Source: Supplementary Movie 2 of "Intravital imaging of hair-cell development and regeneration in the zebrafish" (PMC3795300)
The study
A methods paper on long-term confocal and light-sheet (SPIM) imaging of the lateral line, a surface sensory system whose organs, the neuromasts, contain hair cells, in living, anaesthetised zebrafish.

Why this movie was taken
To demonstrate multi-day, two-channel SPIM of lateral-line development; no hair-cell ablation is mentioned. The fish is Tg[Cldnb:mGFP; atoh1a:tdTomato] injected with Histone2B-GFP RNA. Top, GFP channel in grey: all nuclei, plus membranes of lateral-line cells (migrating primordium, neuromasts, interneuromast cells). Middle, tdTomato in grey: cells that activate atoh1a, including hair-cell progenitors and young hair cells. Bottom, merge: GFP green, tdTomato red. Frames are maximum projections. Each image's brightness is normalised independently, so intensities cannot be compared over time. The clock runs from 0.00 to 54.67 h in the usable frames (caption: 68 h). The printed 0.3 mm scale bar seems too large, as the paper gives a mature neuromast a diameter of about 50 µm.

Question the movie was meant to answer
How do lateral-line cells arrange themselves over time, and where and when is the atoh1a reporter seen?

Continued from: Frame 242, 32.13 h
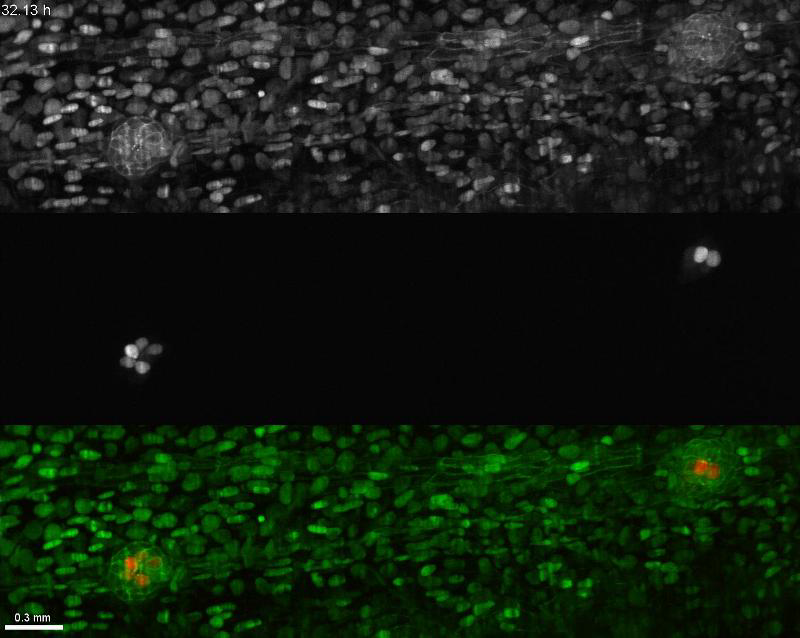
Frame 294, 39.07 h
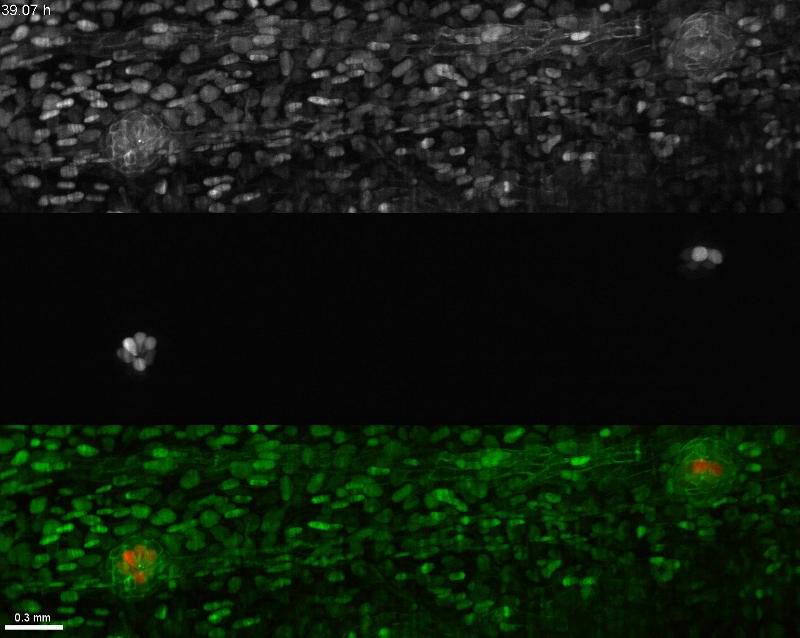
Both neuromasts are recruiting again, and the older one is organising its hair cells around a shared apical centre. In the older organ, the two younger cells draw closer together from about 35.6 h, and their tdTomato now exceeds that of the dimming head-side cell of the first trio and approaches that of the ventral one. The labelled bodies become tapered and point inward. By 39.07 h a bright Cldnb:mGFP spot sits where they converge, probably clustered apices, which supports the flask-shaped hair-cell reading. From about 36.8 h, dim tdTomato fills the ring's gap on the tail-facing, ventral side, probably a sixth cell switching on the reporter, although a deeper cell moving into view would look similar. Another faint body becomes separable on the head-facing edge by 39 h, beside the trio's fading cell.

In the second neuromast, a second wave has begun. By about 34 h three dim bodies can be told apart: one on the bright pair's head side and two along its ventral flank. They roughly double in brightness relative to the pair, to about a fifth of its brighter cell, by 38 h. The two ventral bodies may be a progenitor's daughters, but no division is visible. The bright pair's tilt partly reverses, so it reflected reversible adjustment. Interneuromast cells remain unlabelled.

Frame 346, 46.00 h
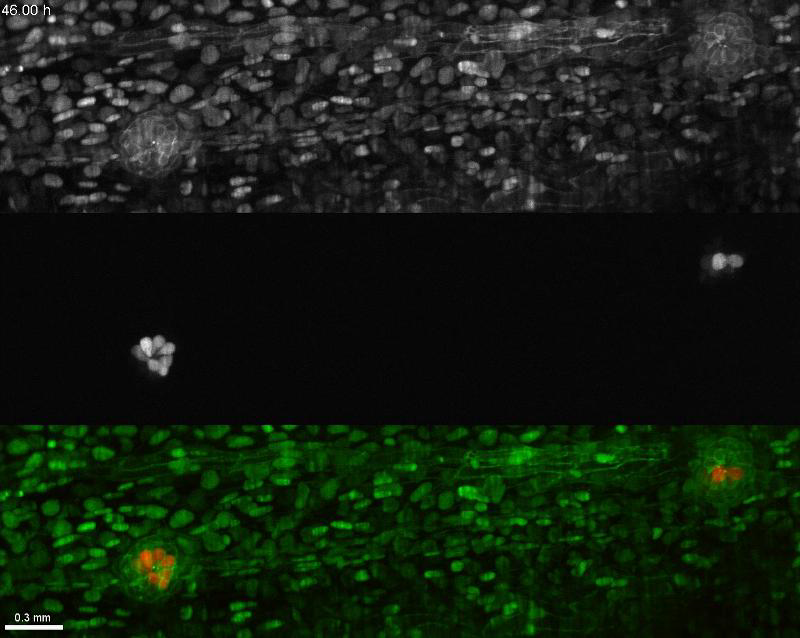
The older neuromast adds a sixth cell to its ring, and this body then appears to become two. The dim tail-ventral body separates from its dorsal neighbour by about 41.3 h, and its tdTomato rises gradually, from about 60% of the ventral cell beside it at 42.3 h to over 80% by 44 h. The gradual rise favours reporter accumulation in a differentiating cell, though movement from deeper tissue could contribute. From about 44.4 h this body elongates along the dorsoventral axis, a notch appears by about 45.2 h, and by 46.00 h two bodies of similar brightness lie there, one at the ventral tip and one on the tail-facing side. Division into sisters would fit, but no rounded cell is seen, so two overlapping tapered cells moving apart could look the same. At least seven bodies can now be counted. On the head side, the trio's fading cell slides under the brightest one, and a single dim body is left at the edge. All keep their places around the Cldnb:mGFP focus, so the shared apical centre is maintained.

In the second neuromast, the bright pair lies almost along the body axis, with a slightly clearer waist between the cells. The dim bodies on its head side and ventral flank persist but gain little more tdTomato relative to the pair. Their maturation therefore lags behind that of the older organ's newcomers.

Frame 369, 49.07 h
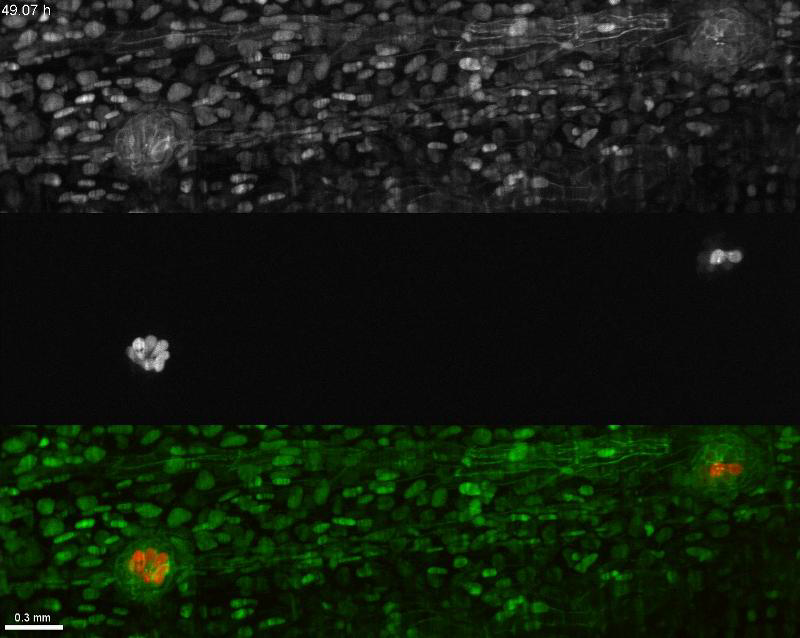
The older neuromast is repacking its hair-cell-lineage cells rather than adding more, and the two bodies that arose on its tail-ventral side stay separate. The tip body brightens until it nearly matches the brightest cell, and the tail-facing body beside it is a distinct bulge by 46.8–48.8 h, so at least seven bodies are present. The ventral tip stays extended until about 48.8 h, then draws in by a few micrometres by 49.07 h, leaving a more compact rosette with a dark middle. Cells are probably shifting their bodies against support cells while their apices remain gathered, although a tilt of the whole organ would shorten the projection too. The dim head-side body gains on its neighbours, probably because tdTomato is accumulating.

From about 48.1–48.9 h a dark band crosses the brightest head-side cell, cutting its rounded body from its inward-pointing part. A compartment that excludes tdTomato could explain it, or a second cell overlapping below, perhaps the trio's fading member. The outline is unchanged, so there is no evidence of death.

In the second neuromast, the bright pair persists with a clear waist, and the dim bodies on its head side and ventral flank remain about a fifth as bright as it, so its second wave still lags. Interneuromast cells stay unlabelled.

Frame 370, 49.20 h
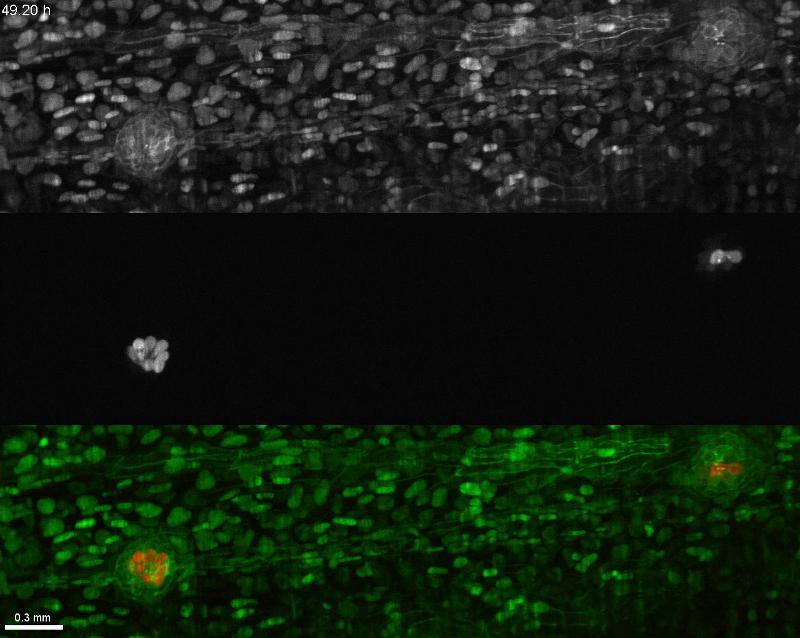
Neither neuromast visibly reorganises in these 8 minutes, as expected for tissue in which hair cells mature and join the organ over hours. In the older organ, at least seven tdTomato-positive bodies keep their places around the dark middle. The tail-ventral pair stays drawn in, so the tighter ring outlasts a single time point, although a tilt of the whole organ remains possible. No extra body separates and no cell divides.

The dark band across the brightest head-side cell is still there, in the same place, so it is a real feature and not image noise; the finer mottling in neighbouring cells does vary between time points and is probably noise. The cell itself remains intact.

The Cldnb:mGFP puncta still mark the point where the bodies converge, which fits gathered apices, and they show no real change in either organ. The second neuromast keeps its bright pair and the dim bodies on its head side and ventral flank.

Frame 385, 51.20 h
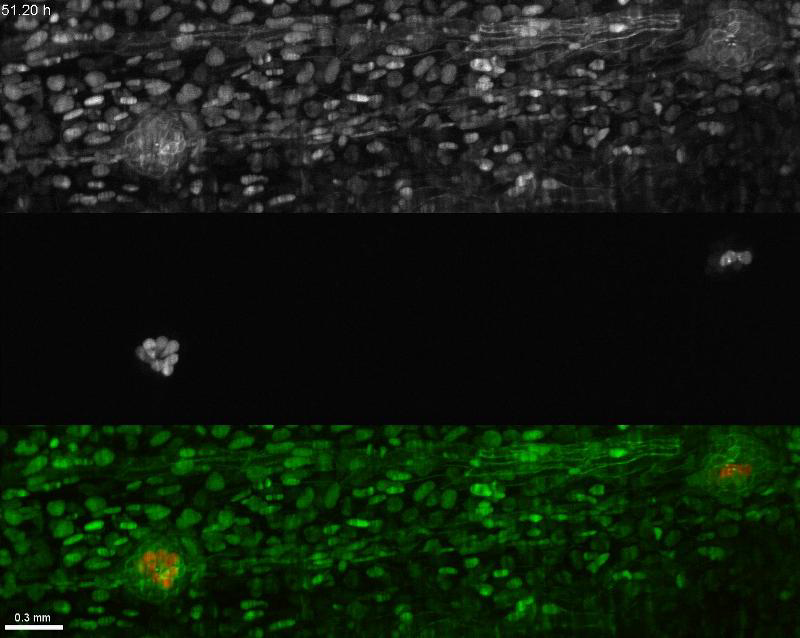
The older neuromast is repacking its hair-cell-lineage cells again, and its tail-ventral group stretches back out. From about 49.9 h the bright ventral-tip body extends ventrally by a few micrometres, and by 51.20 h a waist sets it off from the separate tail-facing body above it. Seven bodies have therefore stayed distinguishable since about 46 h: the bright head-side cell, a dim one at the head-facing edge, two dorsal to tail-dorsal, one tail-facing, one at the ventral tip and one ventral. The tighter ring at 49.07–49.20 h was temporary, but the bodies still surround a dark middle near the Cldnb:mGFP puncta, so apical anchoring probably persists while cell bodies shift.

The dark band in the bright head-side cell persists unchanged in position and the cell stays intact, again giving no sign of death. The second organ's bright cells also look uneven inside, so such texture is not peculiar to one sick cell.

In the second neuromast, the bright pair and the dim bodies on its head side and ventral flank persist without visible addition. Both organs shift tailward together late on, with their spacing unchanged, so this is movement of the fish, not renewed migration.

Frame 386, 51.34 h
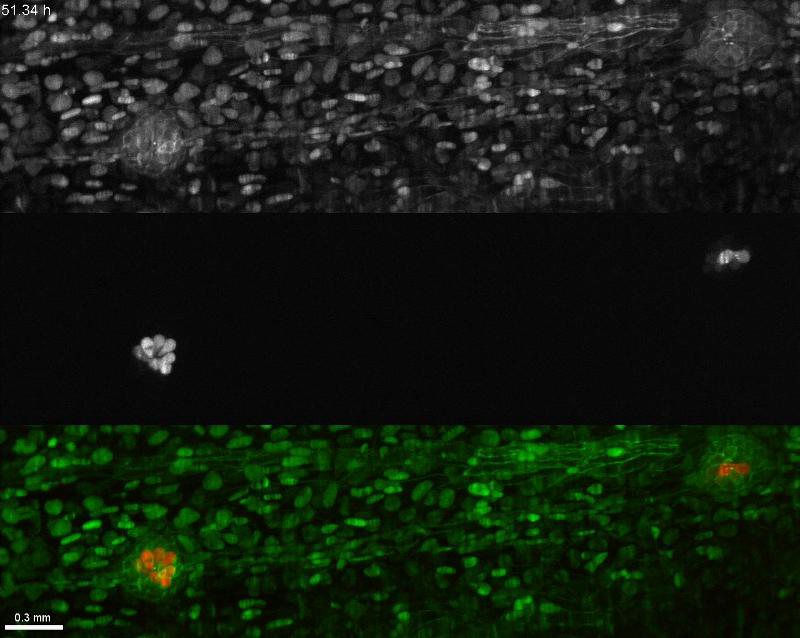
Neither neuromast adds or loses a hair-cell-lineage cell in these 8 minutes; the older organ simply holds the arrangement it had just reached. The rounded tdTomato-positive body at its ventral tip stays in place, still set off by a waist from the tail-facing body above it. With the dim head-side cell, seven bodies can be counted, the same number as over the preceding hours, though overlap of tapered cells could still hide another, and no division is visible.

The dorsal and tail-facing bodies taper toward the dark middle, where a Cldnb:mGFP punctum sits. This supports flask-shaped cells sharing an apical centre.

The second neuromast keeps its bright pair and the dim bodies on its head side and ventral flank. Both organs and the nearby nuclei slip slightly headward together, partly reversing the recent tailward shift, which again indicates movement of the fish rather than migration.

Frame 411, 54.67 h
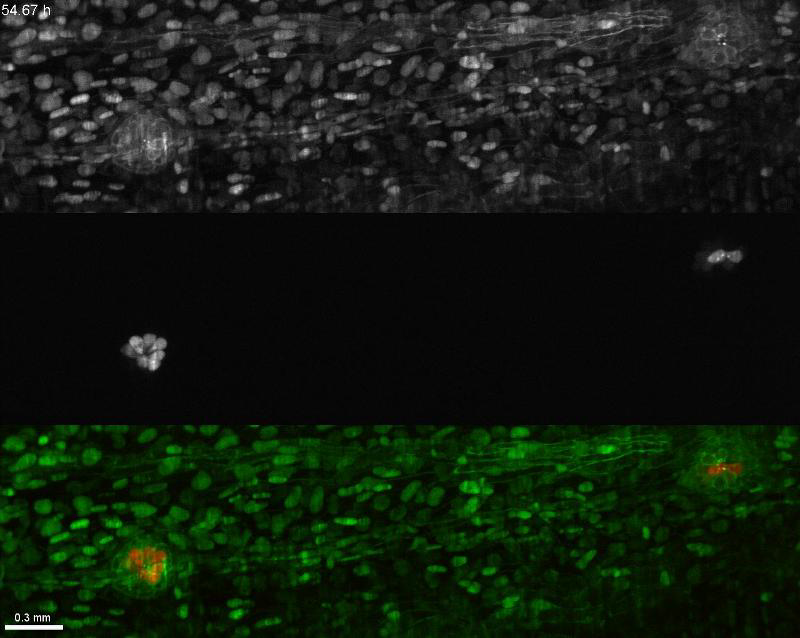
The older neuromast is repacking its hair-cell-lineage cells once more without adding any. The tdTomato-positive body at the ventral tip draws back toward the ring from about 51.9 h, by a few micrometres, and partly re-extends by about 54 h. Throughout, it stays distinct from the tail-facing body above it, which stands out most clearly at 52.1–52.7 h, and from the dimmer ventral cell on its head-facing side, a member of the first trio. Two separate tail-ventral cells therefore fit better than one tilted, tapered cell, and the count stays at seven or more, although no division is visible. The dorsal cells hold their places and taper toward the dark centre, so the apical anchor probably persists while bodies shift around it.

In the second neuromast, the bright pair keeps its waist, and about three dim bodies remain on its head side and ventral flank without catching up. Over the whole movie, hair-cell addition thus stays ahead in the older organ, and reporter signal remains confined to neuromast centres, with none detectable in interneuromast cells. Both organs slip headward together late on, with their spacing unchanged, so the fish moved.

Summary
The lateral-line primordium carries sensory-organ precursors tailward, leaves them behind as neuromasts and links them with interneuromast cells. In other studies, Wnt and FGF signalling pattern it, while Notch confines atoh1a to central progenitors. At 0 h one neuromast had settled. The primordium advanced unevenly, later at roughly 35 µm/h, with a rosette in its leading part. From about 5 h that leading rosette pulled ahead and the connecting cells stretched; the trailing group slowed after about 6.4 h and had almost stopped by 8.3 h. The leading focus left view by about 7.2 h, and the new organ then rounded up.

The older neuromast showed three clear tdTomato-positive bodies by 10.4 h and five by 22.9 h, the last two straight after a cell rounded up at that place. A sixth separated by 41.3 h and appeared to become two by 46.00 h, giving at least seven to the end. These bodies tapered toward a Cldnb:mGFP focus, probably gathered apices, and repeatedly repacked around it. The second kept two bright cells and, from about 34 h, three dim ones. No chromosomes of a dividing hair-cell progenitor were seen, and function was not tested.

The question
The movie answers partly: clearly for tissue arrangement, less so for reporter onset. Cldnb:mGFP shows a migrating cluster (0.00–4.40 h) becoming a separated organ (7.73–9.33 h), then round domes with central foci (18.27–54.67 h), joined by thin strands. Reporter is seen only near organ centres: in the settled neuromast and about two trailing primordium cells already at 0.00 h, thus before deposition. The leading rosette stays dark at 3.33 h and until it leaves view. Later additions appear in the older organ at 22.9–25.20 h and 37–46.00 h, and in the second at 31–39.07 h. Initial onset precedes the movie, and slow tdTomato maturation, noise and per-image normalisation prevent exact timing of atoh1a activation.

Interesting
1. The second neuromast's later cells start on time but then stall. Spacing and migration speed suggest it is about half a day younger, and its dim cells appear at 31–34 h, roughly 10 h after the older organ's second pair. That pair rose from about a quarter to half of the brightest cell's signal in 10 h, whereas the second organ's dim cells reach about a fifth by 38 h and stay there to the end. Innervation, progenitor supply, depth or imaging stress might differ. I am fairly sure of the plateau, not its cause. Age-matched neuromasts in several fish, with a hair-cell marker, would test it.

2. One of the older organ's first three cells fades, from about 65% to 36% of the brightest cell's signal between 26.5 and 42 h, while its neighbours hold or gain. It may be lowering atoh1a activity as it matures, or slipping beneath the brightest cell. Confidence is moderate for the fading, low for the cause; 3D stacks with a second, stable label would separate these.

3. In the older organ a round cell at 22.0–22.5 h is followed by two equally dim cells that brighten together and join a ring whose bodies move around a persistent centre. The paper's Movie 1 shows the same rounding before a progenitor divides into a hair-cell pair. Confidence is fairly good for division, moderate for anchored apices; nuclear lineage tracing and apical-junction imaging would test both.

